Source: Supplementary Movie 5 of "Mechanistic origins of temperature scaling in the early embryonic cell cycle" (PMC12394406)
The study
The authors ask how the timing of the early embryonic cell cycle depends on temperature in several ectothermic species. They film embryos held at set temperatures, compare species, and combine this with frog egg extract experiments and mathematical modelling.

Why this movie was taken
It is one of two zebrafish (Danio rerio) example recordings; this one is at 20 °C, the other at 30 °C. Several embryos are filmed together by time-lapse in a temperature-controlled chamber, in a single panel. No fluorescent marker or treatment is described, and the strain is not given. The clock at top left reads h:min, from 00:00 to 01:07 in the usable frames; its zero is not stated to be fertilisation. Playback is 5 frames per second. No scale bar is given. In the paper, early events were scored by eye from such movies; in multicellular embryos, the cleavage time was taken from the earliest cell to begin dividing.

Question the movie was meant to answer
When do early cell cycle events occur in zebrafish embryos kept at 20 °C, and how long are the intervals between them?

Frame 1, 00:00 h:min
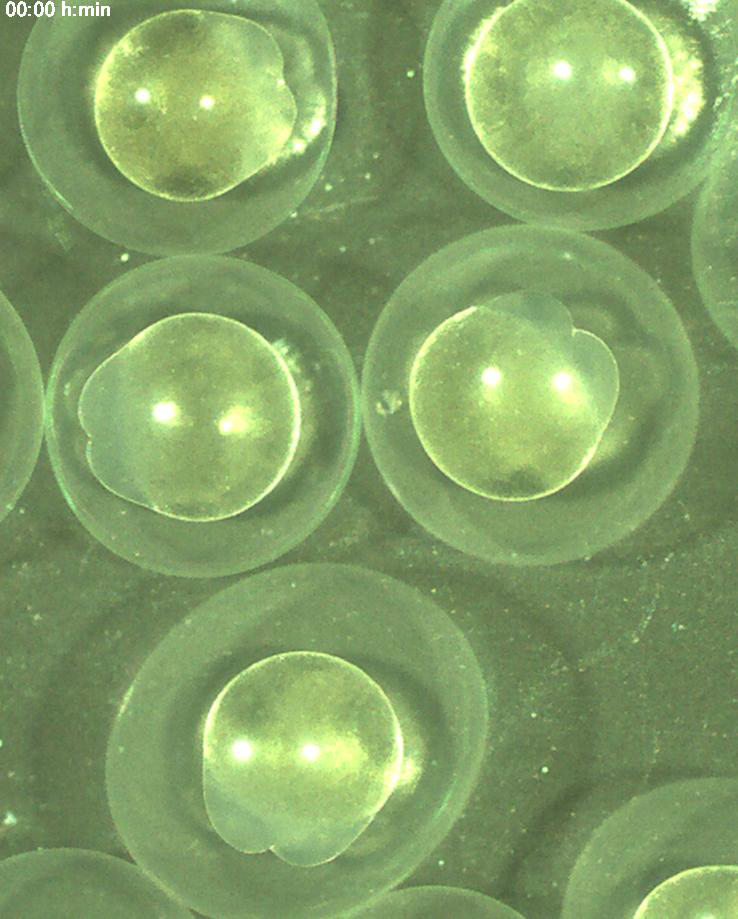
Each zebrafish embryo is one large yolk mass capped by clear cytoplasm, the blastodisc, floating in fluid inside its chorion. Only the cap divides. In zebrafish generally, cytoplasm streams out of the yolk to the animal pole after fertilisation, and a Cdk1–cyclin B oscillator then drives fast, nearly synchronous cycles of S phase and mitosis, with almost no gap phases and little transcription. Each mitosis ends as an actomyosin furrow cuts down through the cap and stops at the yolk (meroblastic cleavage). Maternally supplied enzymes set the pace, so temperature should act directly on their rates. At a standard 28.5 °C these cycles take about 15 minutes; holding embryos at 20 °C tests how far the clock slows, with furrows as its visible readout.

Cleavage has already begun at clock zero, so this is not fertilisation. In four embryos the pale cap carries one notch between two rounded lobes, most likely the two blastomeres of the first division, though a four-cell embryo seen end-on could look similar. The lobes bulge strongly, but whether the furrow has finished cannot be judged from one frame. The similar state of these siblings suggests near-simultaneous fertilisation. The upper-right embryo shows no clear cap, probably because its animal pole faces toward or away from us, so its stage is unreadable.

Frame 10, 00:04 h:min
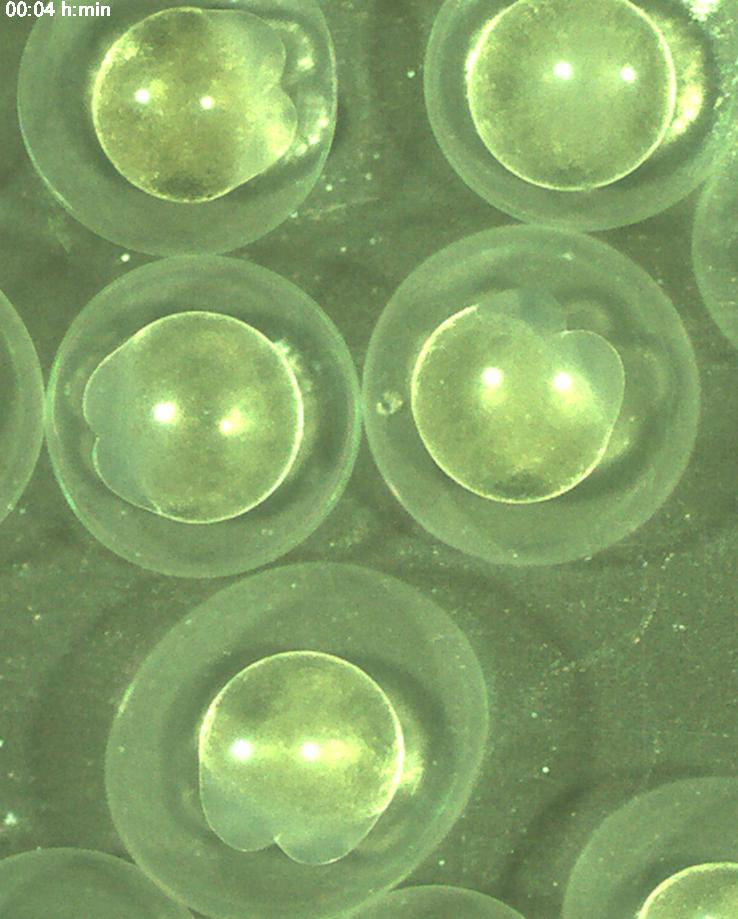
The furrow was probably still cutting at clock zero, and the blastomeres are now finishing their separation. Over these four minutes the cleft deepens gradually toward the yolk in the upper-left and lower embryos and opens more widely, while the lobes beside it become steeper and rounder. The middle-right embryo shows a similar but partly tilted cleft, and the middle-left one changes least. No second notch appears in any readable cap, so this is one cytokinesis progressing, not a new cycle.

In zebrafish generally, falling Cdk1 activity at mitotic exit permits RhoA-driven actomyosin contraction at the furrow, and vesicles then add membrane to the new walls. The rounding probably reflects cortical tension in blastomeres not yet pressed together, which could also open the cleft without its base descending much. The nuclei, not visible here, may already be replicating DNA for the next division. The slow, smooth deepening makes the first appearance of a furrow a better timing mark than its completion.

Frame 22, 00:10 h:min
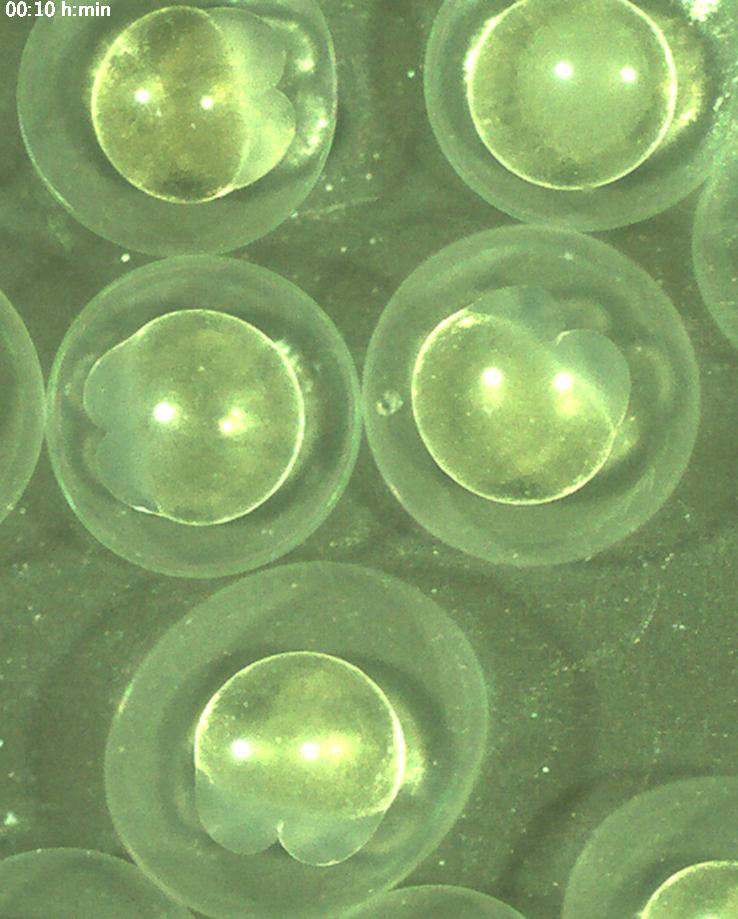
The blastomeres are still completing the same division, and their cytoplasm is separating more cleanly from the yolk. In the lower embryo the cleft reaches deeper and narrows as the two rounded cells bulge toward each other. The middle-left embryo, the least changed before, now shows a deeper notch too. No second furrow appears in any readable cap, so these embryos stay between cleavages for the whole interval.

The yolk–cap border also sharpens gradually, most clearly in the upper-left and lower embryos, where the yolk now ends in a smooth curve beneath a fuller cap. In zebrafish, actin-driven streaming keeps carrying cytoplasm animalward during early cleavages, which probably contributes here; blastomere rounding could also heighten the cap without adding volume.

With Cdk1 activity presumably low and then rebuilding toward the next mitosis, this is probably interphase, though nuclei are not visible. The furrow began before clock zero, so more than ten minutes have passed since its onset, not yet enough to demonstrate slowing.

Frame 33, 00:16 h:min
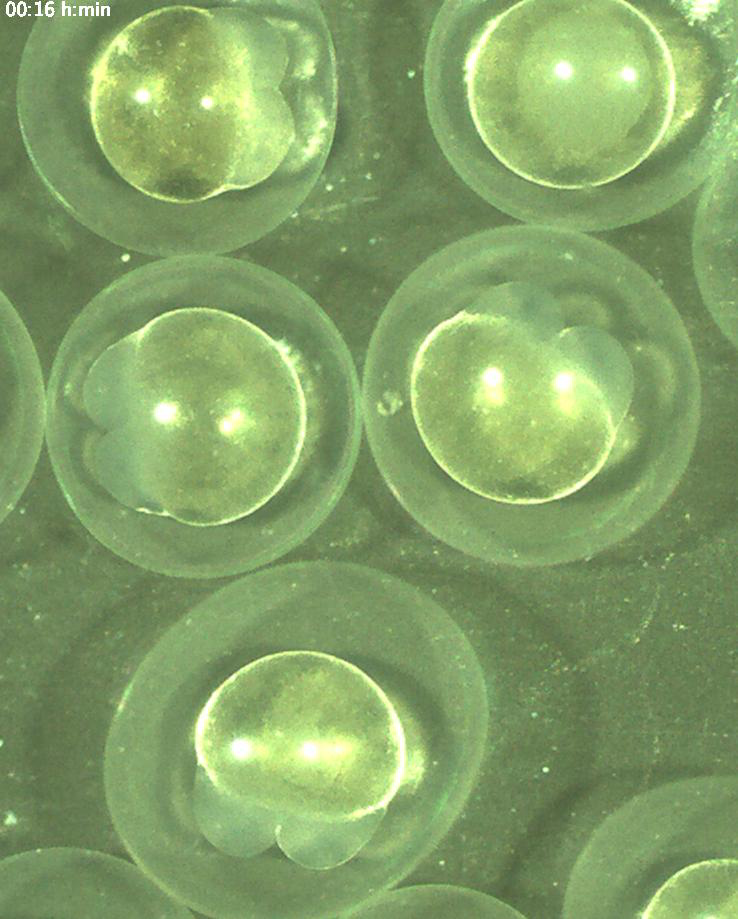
The embryos stay between cleavages: the blastomeres have largely finished separating and are now changing shape and contact. In the upper-left embryo the cleft becomes shallower and the two lobes press side by side, giving a flatter, fuller cap. This probably reflects the new membranes adhering as rounding forces relax, not a reversal of cleavage; in zebrafish generally, an ingressed furrow matures into an adhesive membrane septum (PMC2686166). The middle-right and lower embryos still have steep, rounded lobes with a deep cleft, and the lower embryo's yolk flattens beneath its cap while its lobes hardly shift. Siblings are therefore probably slightly out of step, although viewing angle could also contribute.

The yolk–cap border of the upper-left embryo was crispest at about 00:11–00:12 and is now blurring. Separation of cytoplasm from yolk therefore looks transient, not steadily progressive. The upper-right embryo's pale central disc fits a blastodisc seen along the animal–vegetal axis.

No clear new furrow is visible. At least 16 minutes have passed since furrow onset, already longer than the roughly 15-minute cycle at 28.5 °C. This is the first sign of slowing, possibly through slower cyclin accumulation and Cdk1 activation.

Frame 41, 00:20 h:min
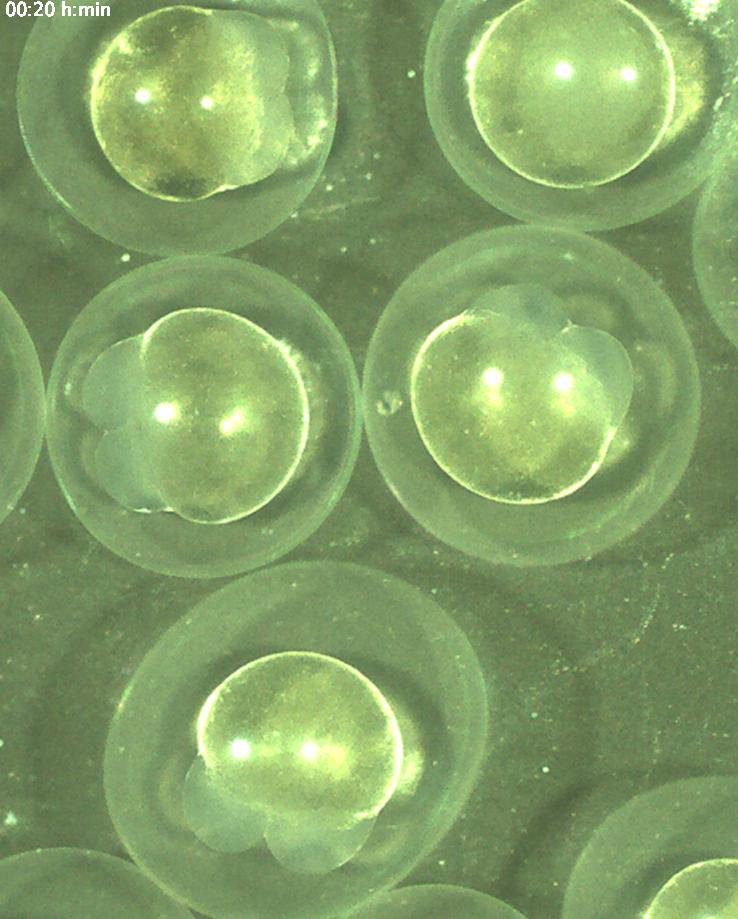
The embryos are reaching the end of this cycle, and the upper-left one may be starting its second cleavage. From about 00:16–00:18 the smooth outer margin of its nearer blastomere develops a corner, and by about 00:20 a second short edge begins to separate there. A surface fold could look the same, so this is only a possible furrow.

Blastomere adhesion also seems to be spreading among the siblings. In the middle-right embryo, whose cleft was steep, the two lobes now flatten and meet further out, leaving a shallower notch, as the upper-left embryo did earlier. That repeat supports new membranes adhering, probably through cadherins, as cortical tension falls.

The middle-left embryo's cap now bulges from a sharper waist where it meets the yolk, and its two lobes project unequally. Cortical contraction at the cap margin or continued cytoplasmic inflow could cause this, but so could a slight roll. In the lower embryo both lobes swing together around the yolk by a few degrees, so this embryo probably turns inside its chorion. Its yolk rounds out at the same time. The earlier flattening came without such a swing, so it was probably a real change of yolk shape.

The lower, middle-right and middle-left embryos show no second furrow. At least 20 minutes have now passed since furrow onset, strengthening the case for a slowed cycle, although nuclear phase remains unseen.

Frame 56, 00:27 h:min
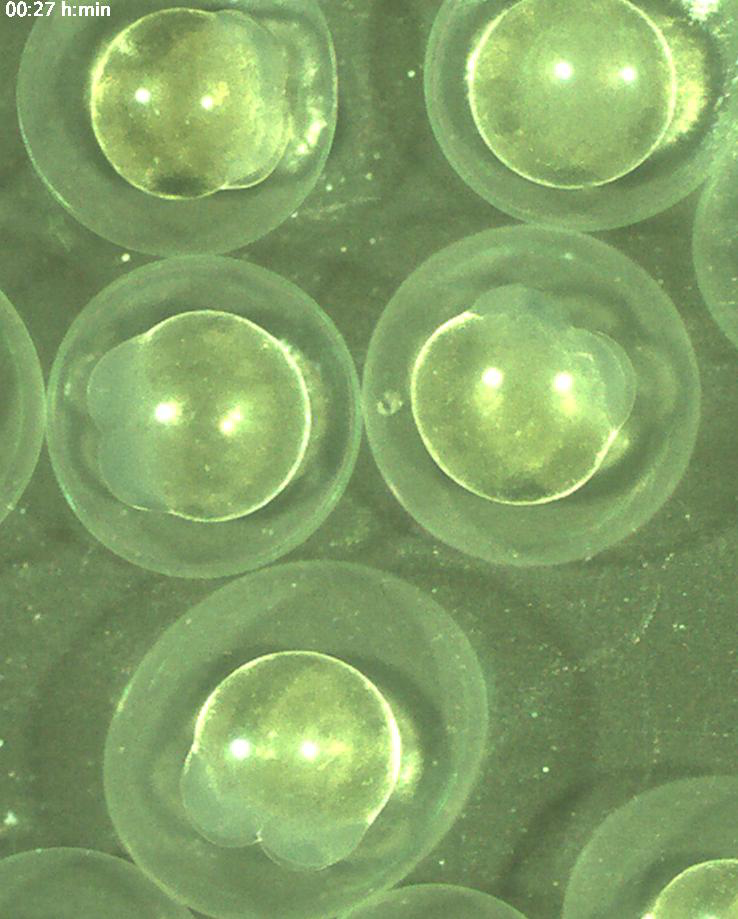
The second cleavage, from two cells to four, is probably now starting in the most advanced embryos. In the upper-left embryo the cap loses its notch, and from about 00:20–00:21 the margin of the nearer blastomere separates into two offset edges that persist. In the middle-right embryo a jagged contour appears inside the lateral blastomere at about 00:22, and by about 00:26–00:27 its outer margin also splits into two arcs. The lower embryo's lobes gain bright rims from about 00:22–00:24, which may be the same event. In zebrafish the second furrow forms at right angles to the first, so when the first is seen edge-on, new daughters should lie one in front of the other. Overlapping outlines in several siblings fit this, though tilt or surface folding could mimic them. The view also means that a missing second notch was weak evidence against division.

Just before and during this, the blastomeres relax. In the middle-left and lower embryos, the last with steep lobes, the cells flatten gradually over the yolk and the cleft becomes shallower. Relaxation just ahead of a furrow would fit cortical tension that falls and rises with the cycle.

If these contours mark cleavage, the first interval exceeds about 20–22 minutes in the upper-left and middle-right embryos, consistent with a slowed clock.

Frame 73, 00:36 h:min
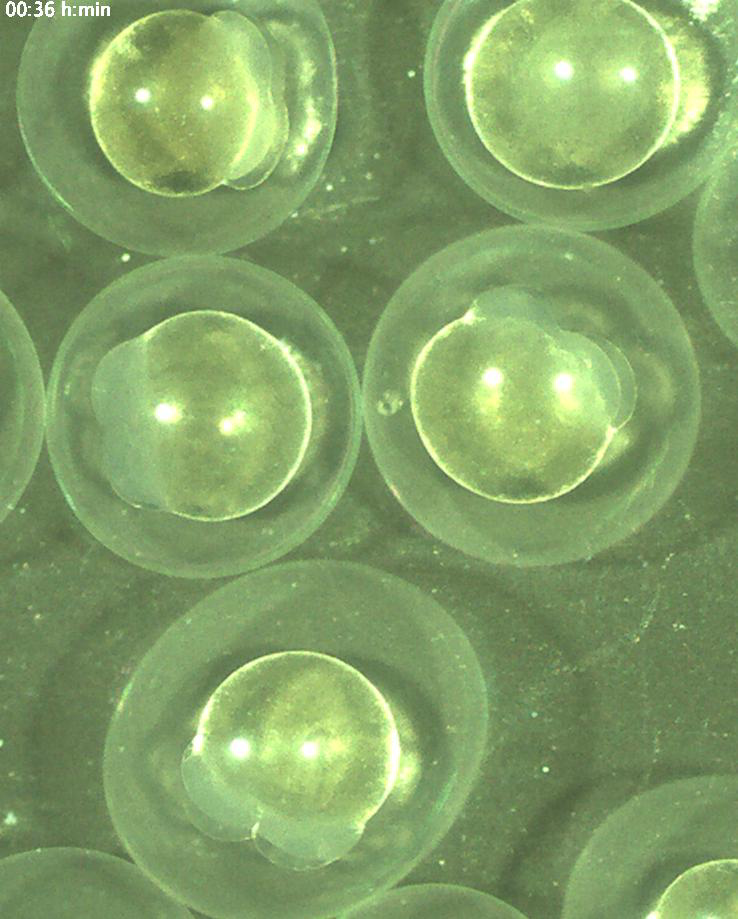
The embryos are now carrying out the second cleavage, most likely from two to four cells. The split margin in the middle-right embryo's lateral blastomere persists and sharpens into two overlapping cell edges. The upper-left cap gradually resolves into offset, overlapping lobes. In the lower embryo a second outline separates from each lobe by about 00:29–00:30 and stands well clear by 00:36. Repetition among siblings makes tilt or surface folding less likely and fits a furrow separating near and far daughters, which round up as their cortices tighten. The middle-left embryo shows no clear doubling, so it may lag or be seen with its daughters aligned.

The yolk–cap border sharpens again, most clearly in the upper-left embryo, where it peaks at about 00:36–00:37, some 25 minutes after its previous peak near 00:11–00:12. Its sharpening, blurring and return therefore look cycle-linked. In zebrafish, cell-cycle-linked bulk actin waves separate cytoplasm from yolk granules, a probable cause here.

This border rhythm gives a cycle estimate that does not depend on judging hidden furrows. Like the furrows, it is longer than the standard 15 minutes, supporting a slowed Cdk1 clock.

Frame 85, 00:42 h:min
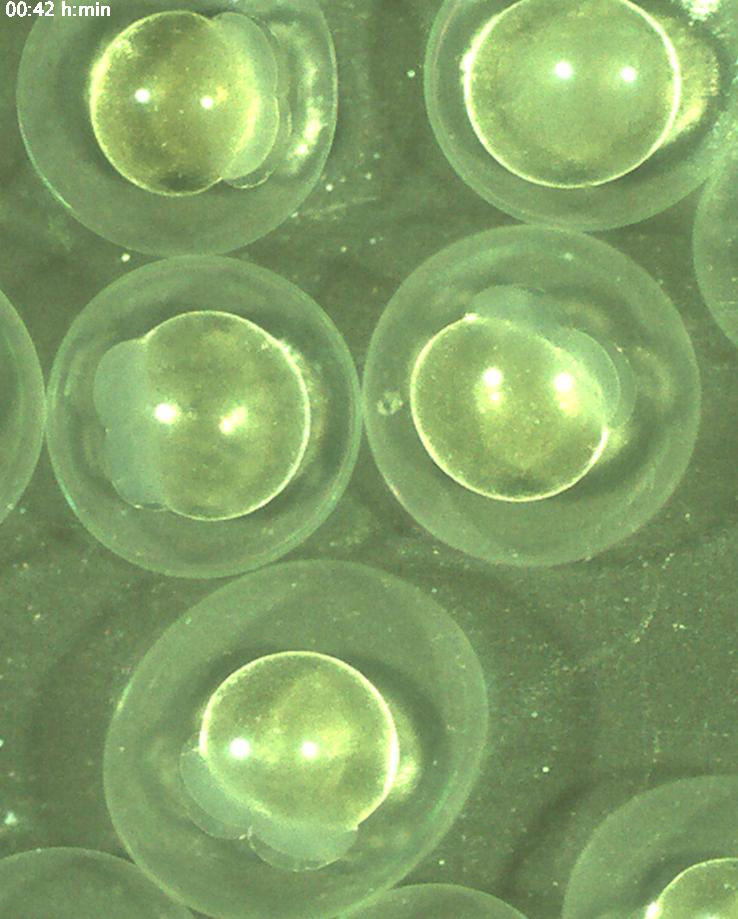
The embryos are completing the same cleavage, and the new daughters are separating more clearly, so the four-cell reading gains support. In the upper-left embryo, a notch becomes clearer along the outer edge of the cap between overlapping lobes. The doubled outlines in the middle-right and lower embryos persist as well. The middle-left embryo still shows two main lobes without convincing doubling, so its cell number stays uncertain.

The yolk also changes shape: in the lower and middle-right embryos it gradually flattens beneath the cells, and in the lower embryo the cleft between the two main lobes becomes shallower. A similar flattening appeared in the lower embryo at about 00:16, during the previous cycle, so the two look like the same step repeated. Cortical tension and actin-driven movement of cytoplasm toward the cap could both reshape the soft yolk, though tilt may contribute.

No further cleavage is visible. If furrowing began between about 00:20 and 00:26, depending on the embryo, some 16–22 minutes have passed, already longer than a standard 28.5 °C cycle in each case.

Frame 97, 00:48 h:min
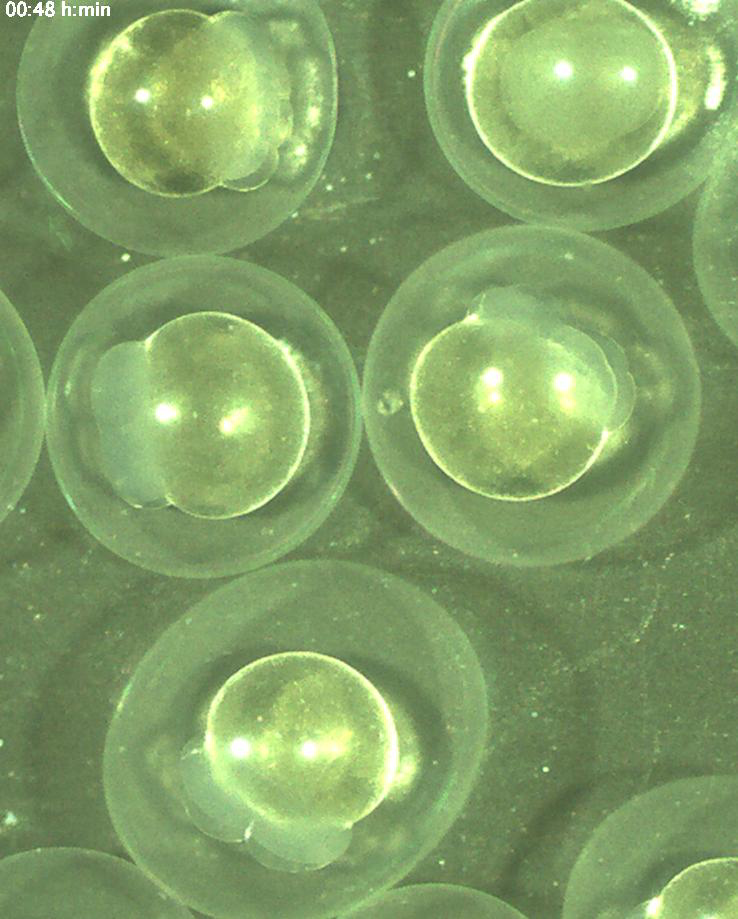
The third cleavage, from four cells to eight, is now starting in the two most advanced embryos. In the upper-left embryo the smooth edges of both overlapping daughters break at about 00:45, and each arc becomes two rounded cells over the next two to three minutes. In the middle-right embryo the inner and outer arcs of the lateral pair both notch at about 00:47–00:48. Near and far daughters furrow at about the same time, as expected if all cells of an embryo leave mitosis together when Cdk1 activity falls.

The other two embryos are still relaxing. In the middle-left embryo the two lobes flatten together and their notch becomes shallower. The lower embryo's yolk–cap border is still crisp and flattened beneath the cells, with no new notch, so this embryo is a little behind. The upper-left border had been blurring before its furrows appeared, as it did ahead of the previous cleavage. These changes look tied to the cell cycle, probably through cycling cortical tension and actin-driven movement of cytoplasm.

The second furrow showed at about 00:20–00:21 in the upper-left embryo and 00:22–00:26 in the middle-right one. The interval to the third is therefore about 24–25 minutes in the first and 22–25 in the second, well beyond the standard 15.

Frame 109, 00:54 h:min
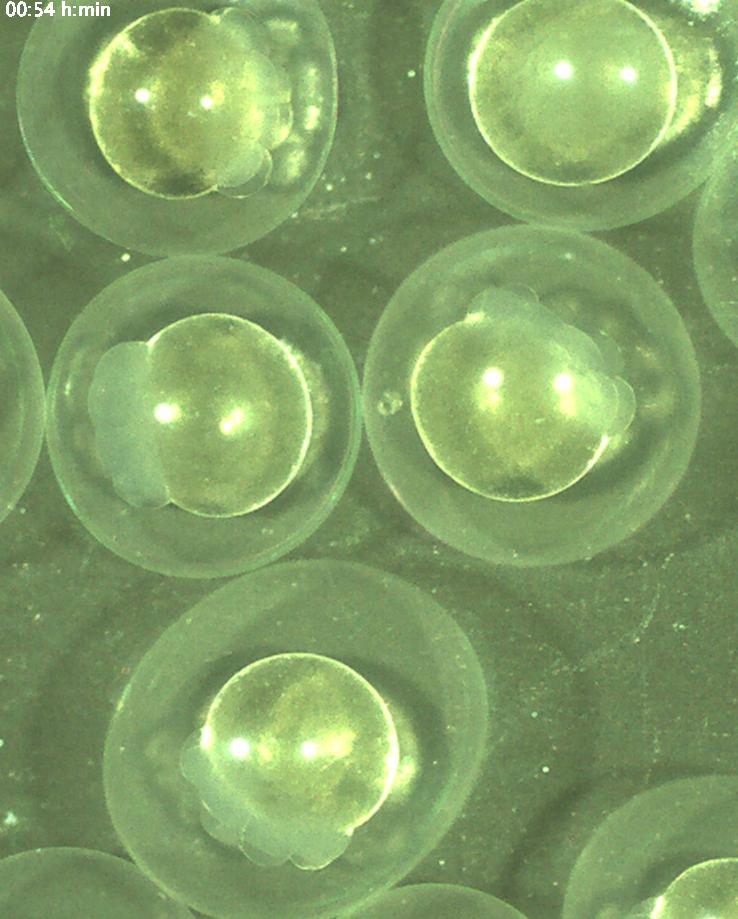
The third cleavage, most likely from four cells to eight, now reaches the lower embryo and probably the middle-left one. In the lower embryo the yolk rounds out and its border blurs, then each of the two relaxed lobes gains a new notch at about 00:51–00:52, and by 00:54 four rounded lobes line the cap. The middle-right and upper-left notches persist and deepen, while the middle-left shows only shallow new indentations, so it may lag or be less favourably oriented.

In zebrafish, third-cycle furrows run parallel to the first, giving two rows of four cells. A row of four therefore fits embryos whose first furrow was seen edge-on, and supports the hidden second cleavage. Large asters probably turn successive spindles by about 90° by sensing cell shape.

In the lower embryo, first furrow onset before zero and the third near 00:51 bracket two cycles, averaging at least about 25 minutes. This is stronger evidence for slowing than any single second-furrow contour, because it does not depend on when that hidden furrow began.

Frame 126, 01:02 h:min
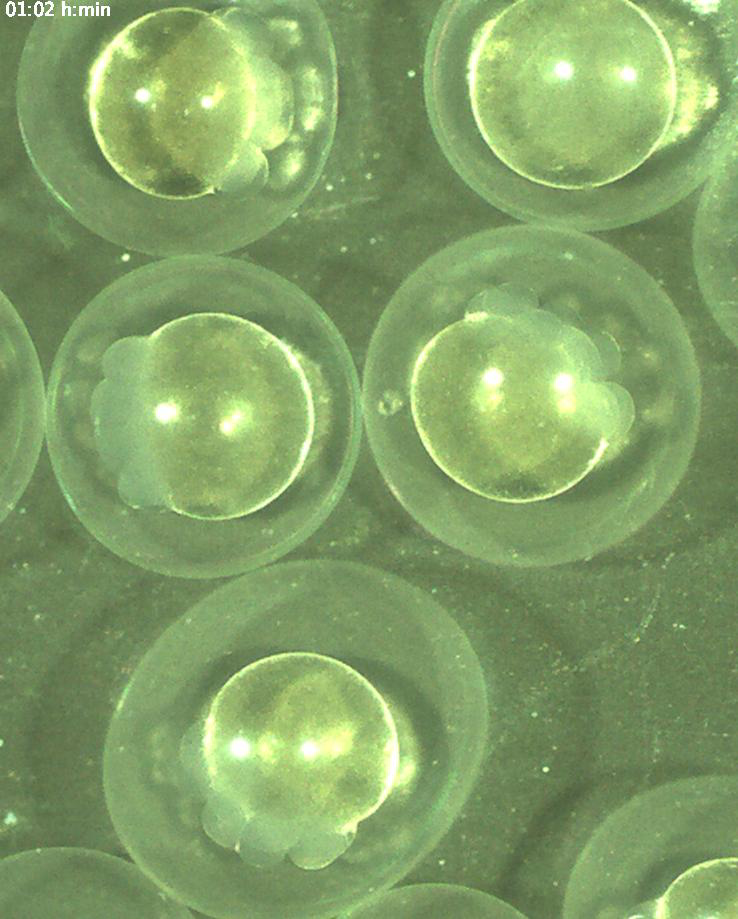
The embryos are completing the four-to-eight-cell cleavage, and the middle-left embryo, whose stage was uncertain, has now joined its siblings. Its shallow indentations deepen steadily, and by about 00:58 the outermost blastomeres bulge as separate rounded lobes beside a broader centre. That outline fits a row of four cells, so its second cleavage probably was hidden along the line of sight. It trails the lower embryo by only a few minutes, as expected if each embryo runs its own clock from a slightly different start.

Elsewhere the existing furrows deepen without new ones appearing. Marginal blastomeres round up strongly in the upper-left and middle-right embryos, probably because cortical tension meets less resistance where a cell has fewer neighbours.

The upper-left yolk–cap border gradually sharpens from blurred to crisp, again during cleavage. This recurrence strengthens the link to the cell cycle, probably through actin-driven separation of cytoplasm from yolk granules, although changing cell shape could contribute.

